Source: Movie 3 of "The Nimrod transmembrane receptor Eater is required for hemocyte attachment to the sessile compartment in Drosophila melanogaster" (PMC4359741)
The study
The authors delete the gene eater, which encodes a transmembrane receptor of hemocytes (larval blood cells), and compare mutant and control larvae for phagocytosis, hemocyte numbers, location and adhesion. Larvae have two hemocyte types when unchallenged: plasmatocytes (macrophage-like) and crystal cells (rounded, containing prophenoloxidase crystals).

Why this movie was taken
To watch live crystal cells and their neighbours just after dissection. Two third-instar larvae were opened in 6 µl PBS-0.1% BSA on a glass slide under a cover glass. Crystal cells were located by BcF6-CFP, then filmed by DIC (100x oil), so the movie is grey with no fluorescence. The line also carries EaterGAL4, UAS-2xeYFP and msn9-mCherry, not shown here. Single panel; cells are not labelled by type. Imaging typically began less than 2 min after dissection; frame interval not given. Scale bar 10 µm.

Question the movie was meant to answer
How do the different hemocytes in the field look and behave over time after dissection, and how are they placed relative to one another?

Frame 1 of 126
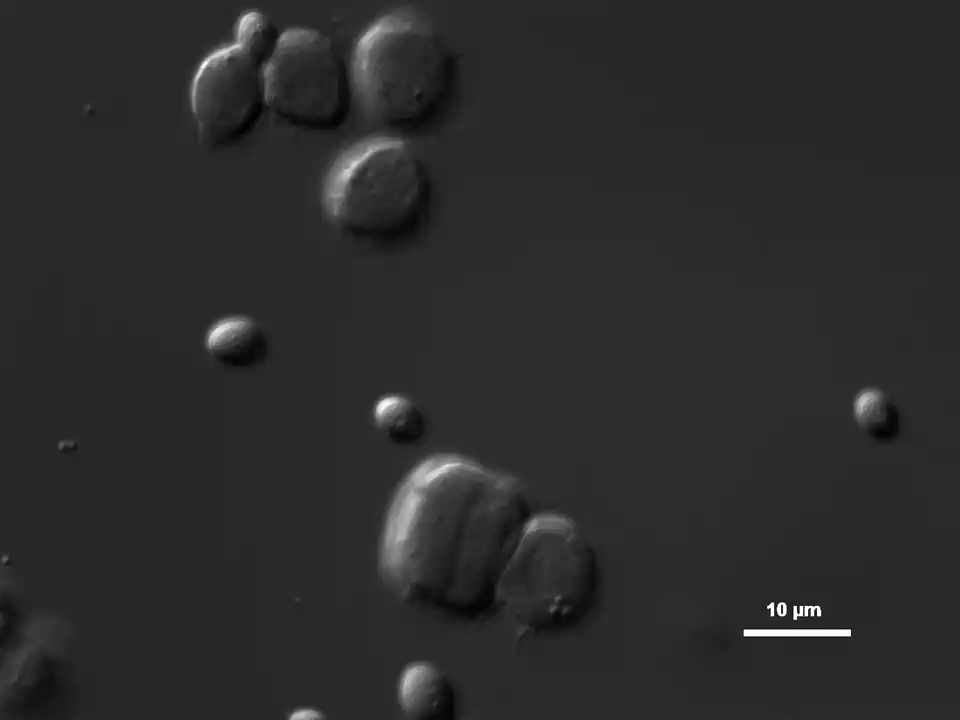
These are larval hemocytes released from the fly's body cavity, probably only minutes ago. In the larva, plasmatocytes circulate or sit in patches under the body wall, engulfing microbes and debris. Crystal cells carry prophenoloxidase, partly as crystals, and can rupture to release it for melanization after wounding. Eater is a plasmatocyte surface receptor, so the study asks whether removing it changes adhesion and how the two cell types associate. On glass, plasmatocytes normally attach and push out actin-driven lamellipodia or filopodia, whereas crystal cells tend to stay round and are fragile.

At this point the hemocytes are intact, with compact bodies and short projections at the edges of a few cells. Coarse compression in this first image would hide thin sheets and fine filopodia, so it cannot show how far they have spread. The larger cells, roughly 7–10 µm across, sit in loose groups. In the lower group, one body about 13 µm wide is crossed by a straight groove, which could be the border between two pressed cells or an internal inclusion. Its flattened contact with the neighbour suggests adhesion, though crowding could do the same. The neighbour holds a few granules, possibly vesicles or crystals. Isolated ovals of 4–6 µm may be small hemocytes, fragments or even yeast. Shape alone cannot assign cell type or genotype yet.

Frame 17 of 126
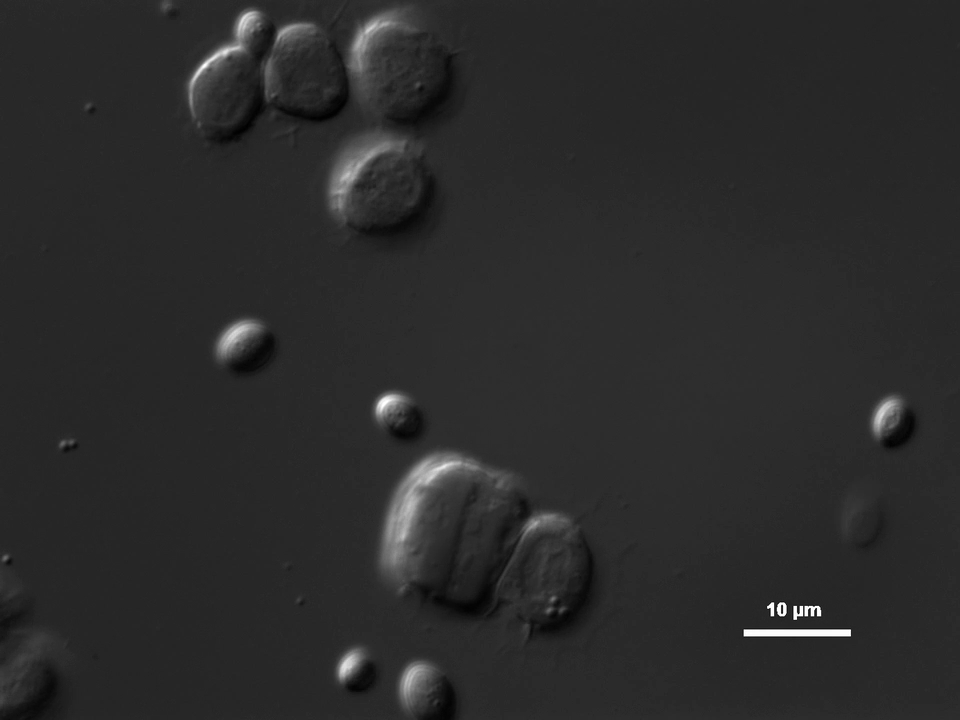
The hemocytes already grip the glass. The granule-bearing neighbour of the grooved body, probably a plasmatocyte, is ringed on its free side and base by a thin lamella that reaches 2–3 µm beyond the cell body and carries short radial ribs, probably filopodia or actin bundles. It is visible by about frame 10, as soon as the image is fine enough to show it, and then holds its position, so the cell probably began to spread before the movie started. Several cells in the upper group also hold fine filopodia against the glass; these too become visible in the first ten frames and then stay put, so their growth was not necessarily caught here. The cell bodies hardly move, so this is attachment rather than migration.

The grooved body stays intact and pressed against its neighbour. Its straight, slab-like faces keep their form, which makes rigid paracrystalline inclusions, and so a crystal cell, more likely than two pressed cells, but only the CFP could confirm it.

Several of the small smooth ovals drift and turn without protrusions, so they are not firmly attached; yeast from the larval food is a plausible identity. The one beside the grooved body stays put, as does the small round body held against the upper group.

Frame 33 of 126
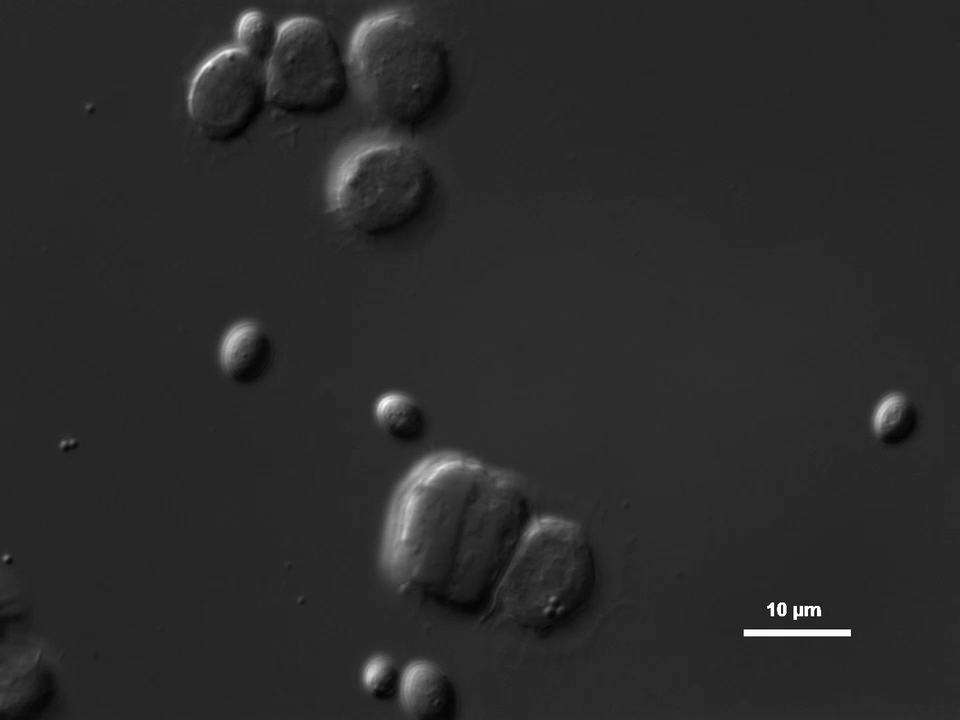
The granule-bearing neighbour of the grooved body keeps its lamella rather than starting one. On the free side the thin sheet stays 2–3 µm beyond the cell body, while at the base it gains up to a micrometre and more fine ribs. The short spike that stood in the middle of the base thins from about frame 20 and is gone by about frame 30, probably retracted or absorbed into the sheet; a separate process at the corner of the base next to the grooved body stays. Branched actin polymerisation probably maintains this lamella while adhesions hold it to the glass, which makes a plasmatocyte the likely identity. The cell body barely moves and keeps its contact with the grooved body, so spreading has not pulled the pair apart.

The grooved body puts out no comparable sheet and its slabs keep their form, as expected of an intact crystal cell that has not ruptured. In the upper group, the middle cell shifts by less than a micrometre and becomes more angular, while fine processes remain on the glass behind it, suggesting tension against anchored points.

Two small ovals beneath the pair have come to lie side by side, probably by passive drift.

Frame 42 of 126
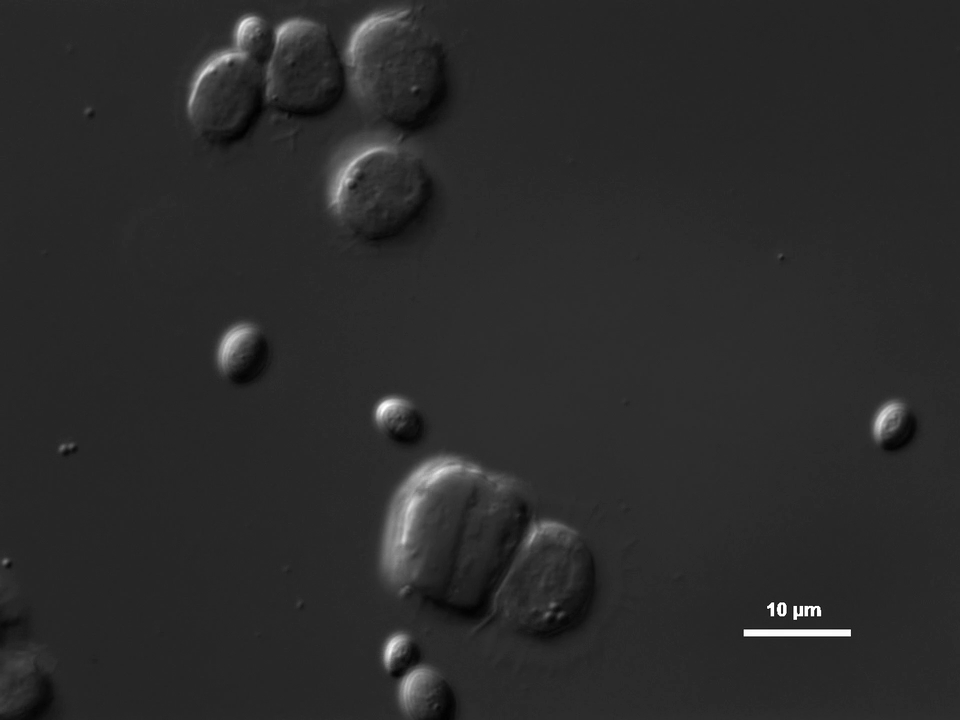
The granule-bearing neighbour of the grooved body holds its spread state rather than advancing much further. Its thin lamella remains a faint fringe around the free side, with fine radial ribs below the base that are probably filopodia or actin bundles within the sheet. The cell body stays put, as expected if its adhesions are anchored and the actin activity is confined to the margin. The spike at the corner of its base, next to the grooved body, becomes more distinct; it is a different process from the one that disappeared from the middle of the base, which does not return.

The grooved body keeps its slabs and smooth outline and shows no sign of rupture, still fitting a crystal cell. In the upper group, the lowest cell looks rounder and shows two granules near its edge, though a slight focus change could reveal these. The largest upper cell now shows short spikes on its outer side and a thin bridge toward the lowest cell, so it is probably anchoring too.

Beneath the pair, the smaller oval tilts and pivots by roughly a tenth of a turn around its partner while staying close to it. Neither puts out visible protrusions, so passive tumbling with weak sticking is likelier than crawling.

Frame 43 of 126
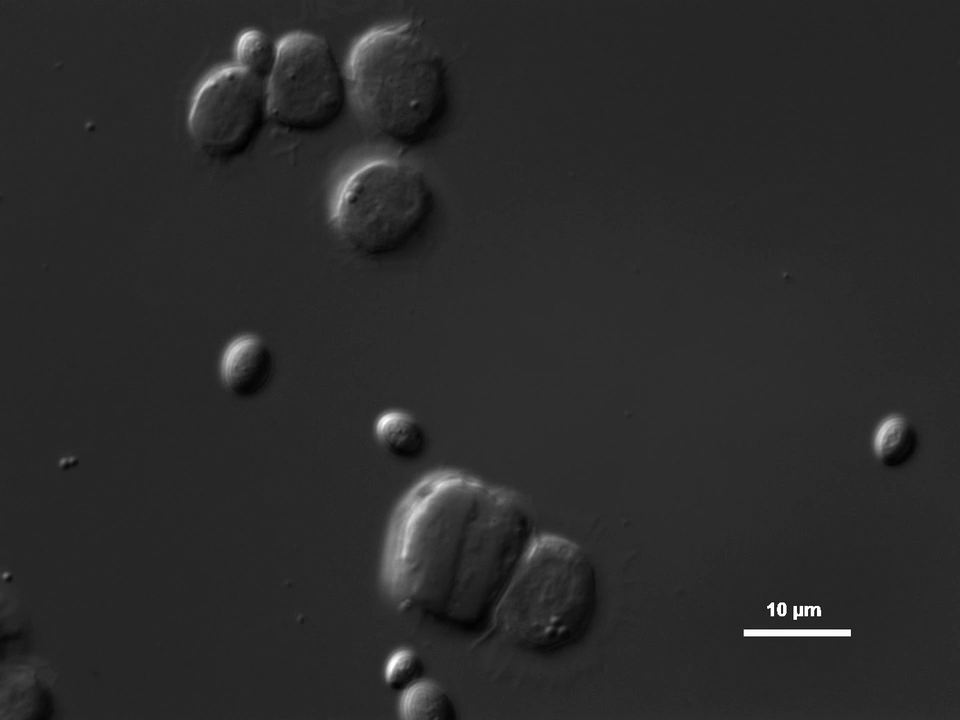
The hemocytes did not visibly change their behaviour over this single frame. All of them, together with the glass-bound processes beside the upper group, shift by the same distance of just over 1 µm while keeping their spacing. The slide or stage therefore moved, and this is not migration.

The cells ride through the shift with their contacts intact. The granule-bearing neighbour, probably a plasmatocyte, keeps its basal spike, its granule cluster and its flat contact with the grooved body, so the pair stays together. The grooved body keeps its slabs and has not ruptured, as expected of an intact crystal cell. A small dimple near its rounded margin is clearer now, but a slight focus change could explain that.

Once the common shift is discounted, one isolated oval and a few free specks still move slightly on their own, which fits loose particles jostled by fluid or Brownian motion.

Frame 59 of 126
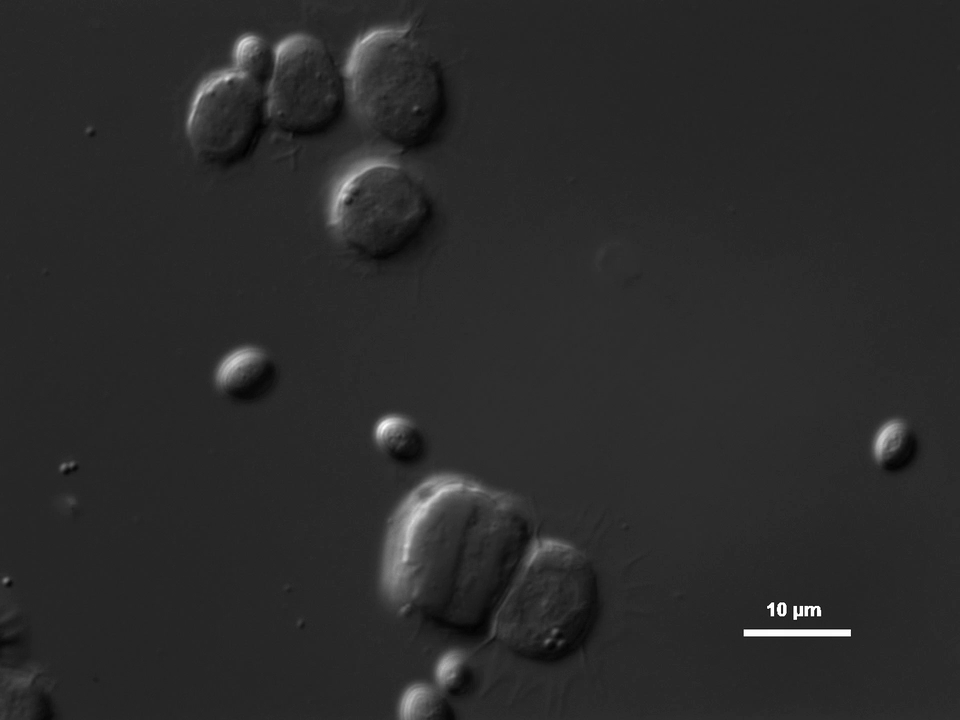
The granule-bearing neighbour of the grooved body is elaborating its spread margin. Fine radial processes now fan out past the edge of its lamella, with tips about 5–6 µm from the cell body on its free side and base, roughly 2 µm farther than before, and another stands clearly at the top of its contact with the grooved body. These are probably filopodia growing from actin bundles that ribbed the lamella, though slightly sharper focus at the glass may reveal some that already existed. The cell body does not travel once a small shift common to the whole field is discounted, so this is spreading in place and further supports a plasmatocyte identity.

The grooved body stays smooth-edged, unruptured and in contact, with its slabs unchanged. In the upper group, the largest cell also sends out a pair of long spikes and several fine radial processes on its outer side, so the plasmatocyte beside the grooved body is not alone in this; the other upper cells spread little and keep their places.

Beneath the pair, the smaller oval swings quickly over its partner to the other side, then slows and ends beside the tip of the plasmatocyte's basal spike. This still looks like passive tumbling; whether the spike catches it is unclear.

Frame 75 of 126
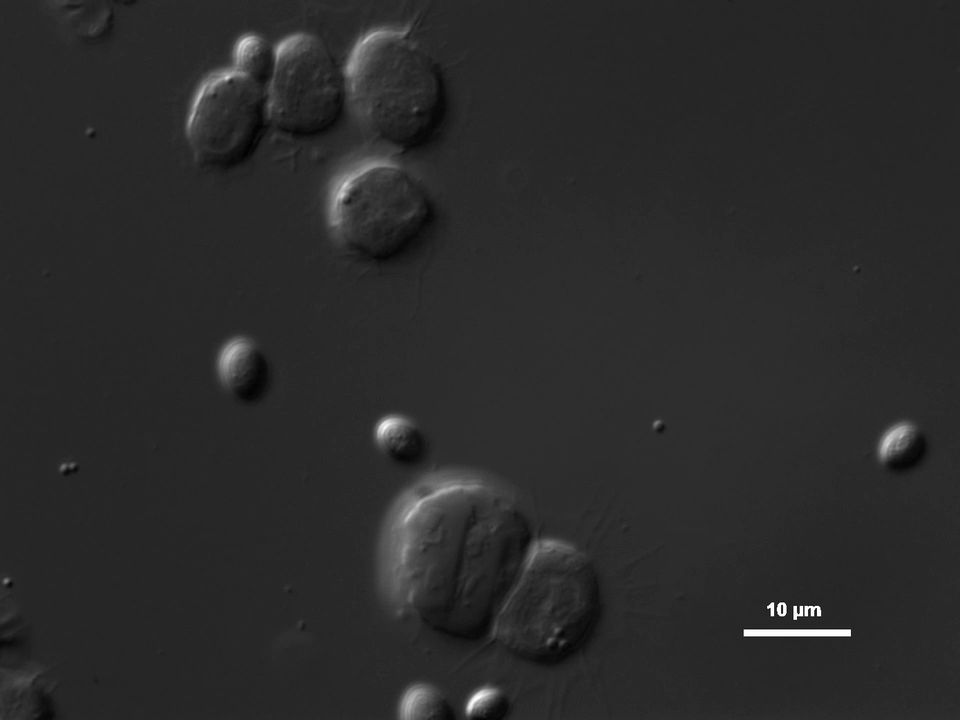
The grooved body, probably a crystal cell, is starting to destabilise. It holds its form at first, then over the later part of the interval the slabs lose their smooth faces: angular steps and notches appear on both sides of the groove. A soft, blurred rim also widens around the cell's free side and top, and its outline becomes rounder. The membrane is probably lifting off the inclusions as the cell swells, while the prophenoloxidase crystals begin to dissolve or crack. Crystal cells are known to rupture and release this enzyme, but no rupture is visible yet, and a focus change could add to the blur, though it would not easily explain the new facets.

The neighbouring plasmatocyte keeps its flat contact, granules and radial processes, now reaching about 6 µm on its free side, so the change is confined to one cell. The small oval drifts several micrometres from the basal spike, which therefore did not hold it.

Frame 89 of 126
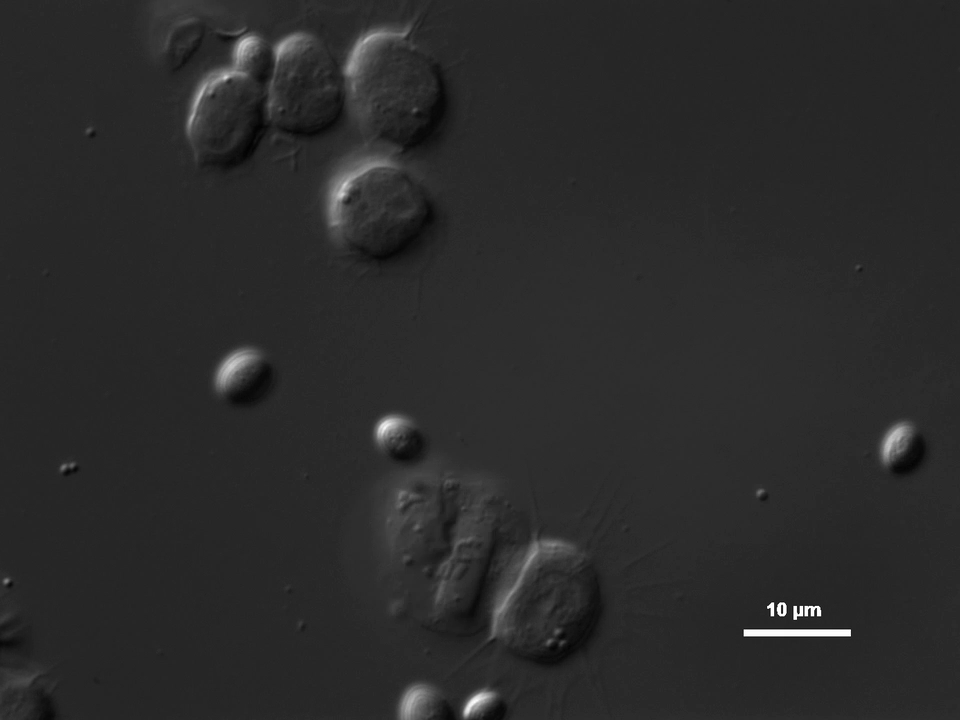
The grooved body has ruptured, which strongly supports a crystal cell. It swells first, its outline moving outward by about 2 µm on the free side over some ten frames, while the slabs separate from the cell edge and the one on the free side already recedes at its base. Then between frames 84 and 85 it collapses: the bright cell edge disappears and the slabs are suddenly laid bare, to erode into steps and granules over the next frames. The membrane probably gave way, letting cytoplasm escape and exposing the prophenoloxidase crystals to buffer, where they dissolve. The slab on the free side crumbles fastest, while the one nearer the plasmatocyte persists as a shorter, pitted bar. A faint outer edge remains where the swollen rim had reached. Crystal cells are known to rupture on injury (PMC4006879); osmotic stress, air exposure or regulated lysis could each be the trigger here. No melanin darkening is visible.

The plasmatocyte survives intact. Its side facing the crystal cell becomes sharply outlined as the slabs pull away, a few frames before the rupture, and stays straight between processes at the top and base, so its own adhesions probably hold it. It does not visibly engulf the remains. The small oval above also stays put, so it was probably stuck to the glass rather than to the crystal cell.

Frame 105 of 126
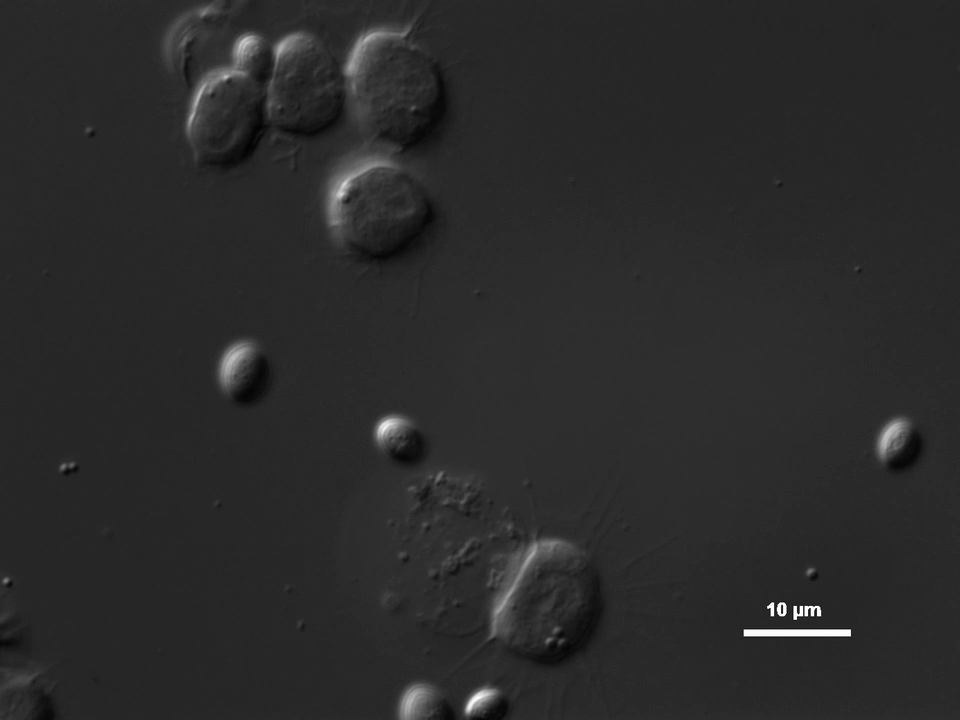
The crystal cell's prophenoloxidase inclusions finish dissolving, and the cell is reduced to a residue. The surviving slab shortens, fades to a pitted patch within about five frames and is gone by about frame 97. It thins away without breaking into pieces that drift off, which fits protein crystals dissolving into the buffer. The faint halo around the remains keeps an edge close to where the swollen rim lay when the cell burst, creeping outward by only about half a micrometre, and a thin arc still marks the cell's base; both fit a membrane ghost better than freely diffusing protein. The remaining granules then keep almost the same arrangement to the end of the interval, so they are probably insoluble organelle, nuclear or cytoskeletal debris held on the glass or in the ghost. No darkening is visible; melanin would also require enzyme activation and substrate, which the dilute buffer may limit.

The neighbouring plasmatocyte keeps its radial processes and its straight face toward the debris, and shows no engulfment or advance. The upper hemocytes also stay intact, so lysis remains confined to this one cell. Beside them, a thin leaf-like fragment unfolds into a curved, pale sheet; its identity is unclear.

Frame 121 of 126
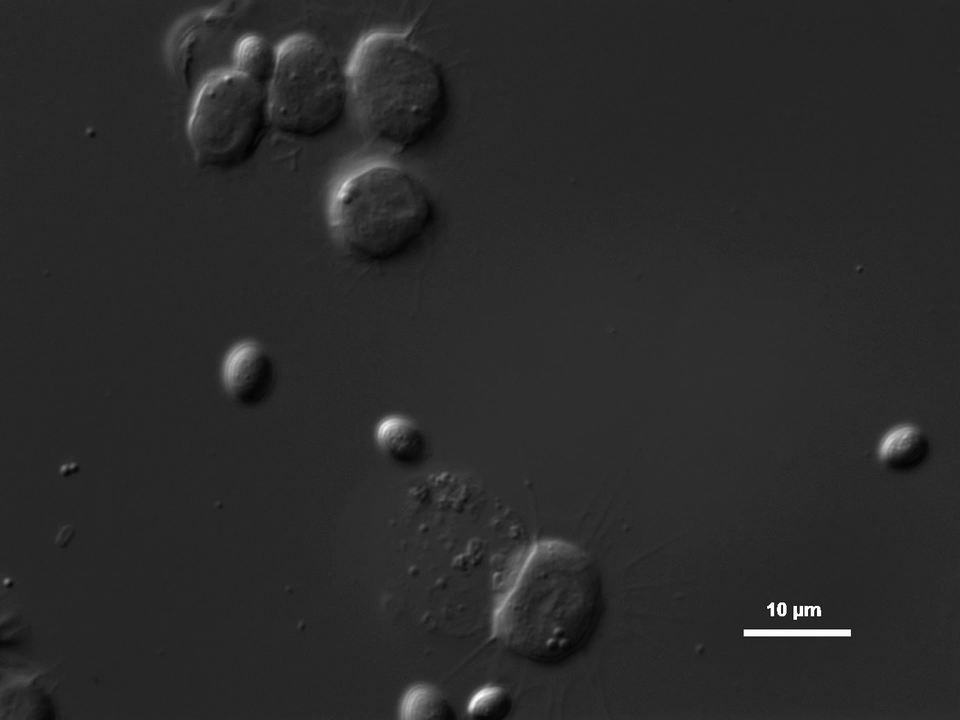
The system has settled: lysis is over, and the crystal cell's remains persist as a ghost whose contents barely rearrange. The coarse granules keep their overall pattern, though a few in the middle clump together or shift by about a micrometre or less and look rounder. They are therefore tethered only loosely, probably by collapsed membrane or cytoskeleton, and resist dissolving as the prophenoloxidase crystals did. The faint halo neither spreads visibly nor darkens, so there is still no sign of melanin.

The neighbouring plasmatocyte keeps its straight face and radial processes. Small ring-like remnants lie against that face, sharper than before, perhaps vesicles or membrane scraps stuck there, but they stay outside and no phagocytic cup forms. The upper hemocytes also hold their places without further lysis or clear spreading. The isolated oval farthest from the groups turns passively, unlike the one above the ghost, which stays fixed to the glass.

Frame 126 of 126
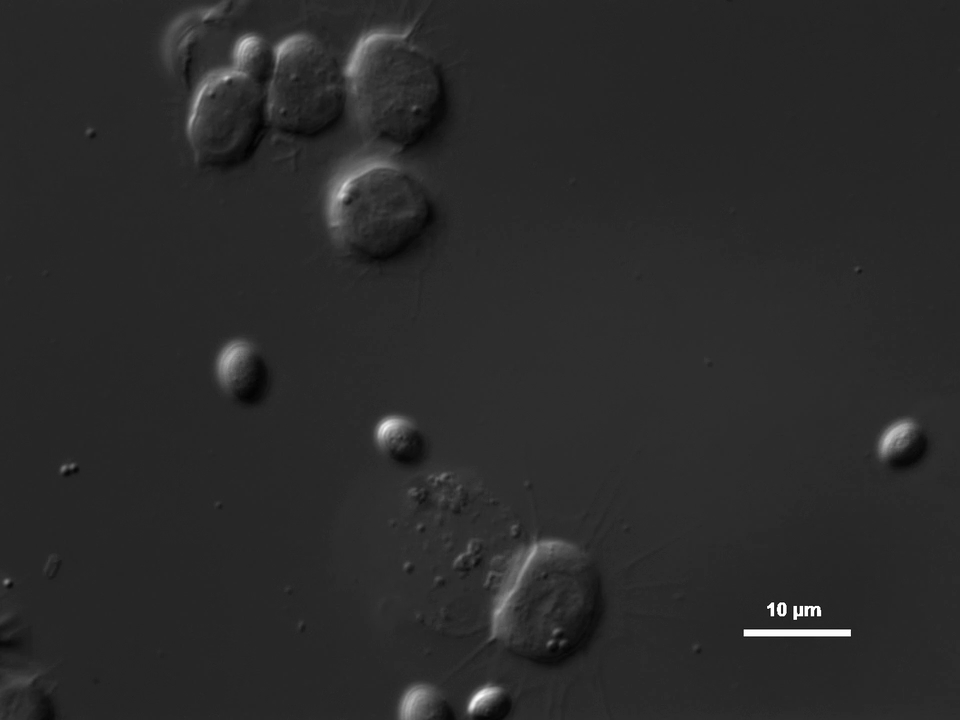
The hemocytes stay in the settled state that followed lysis. The crystal cell's ghost keeps its coarse granule clusters in place, while a few small granules, and the ring-like remnants against the plasmatocyte's face, shift slightly or fade. This fits loosely tethered debris jostled by Brownian motion, with a small focus change possibly adding to the fading. The faint halo keeps a rounded edge instead of dispersing, which favours a collapsed membrane or gelled material over freely diffusing protein. It shows no melanin darkening.

The neighbouring plasmatocyte keeps its straight face and radial processes without engulfing the debris, and the upper hemocytes remain intact. The isolated oval on their side of the ghost drifts by about half a micrometre, and a tiny rod-shaped particle by about 3 µm, so both are unattached.

Over the whole movie, only the crystal cell lysed, although its neighbours shared the same buffer, which points to a fragility of its own. One such event cannot reveal the genotype.

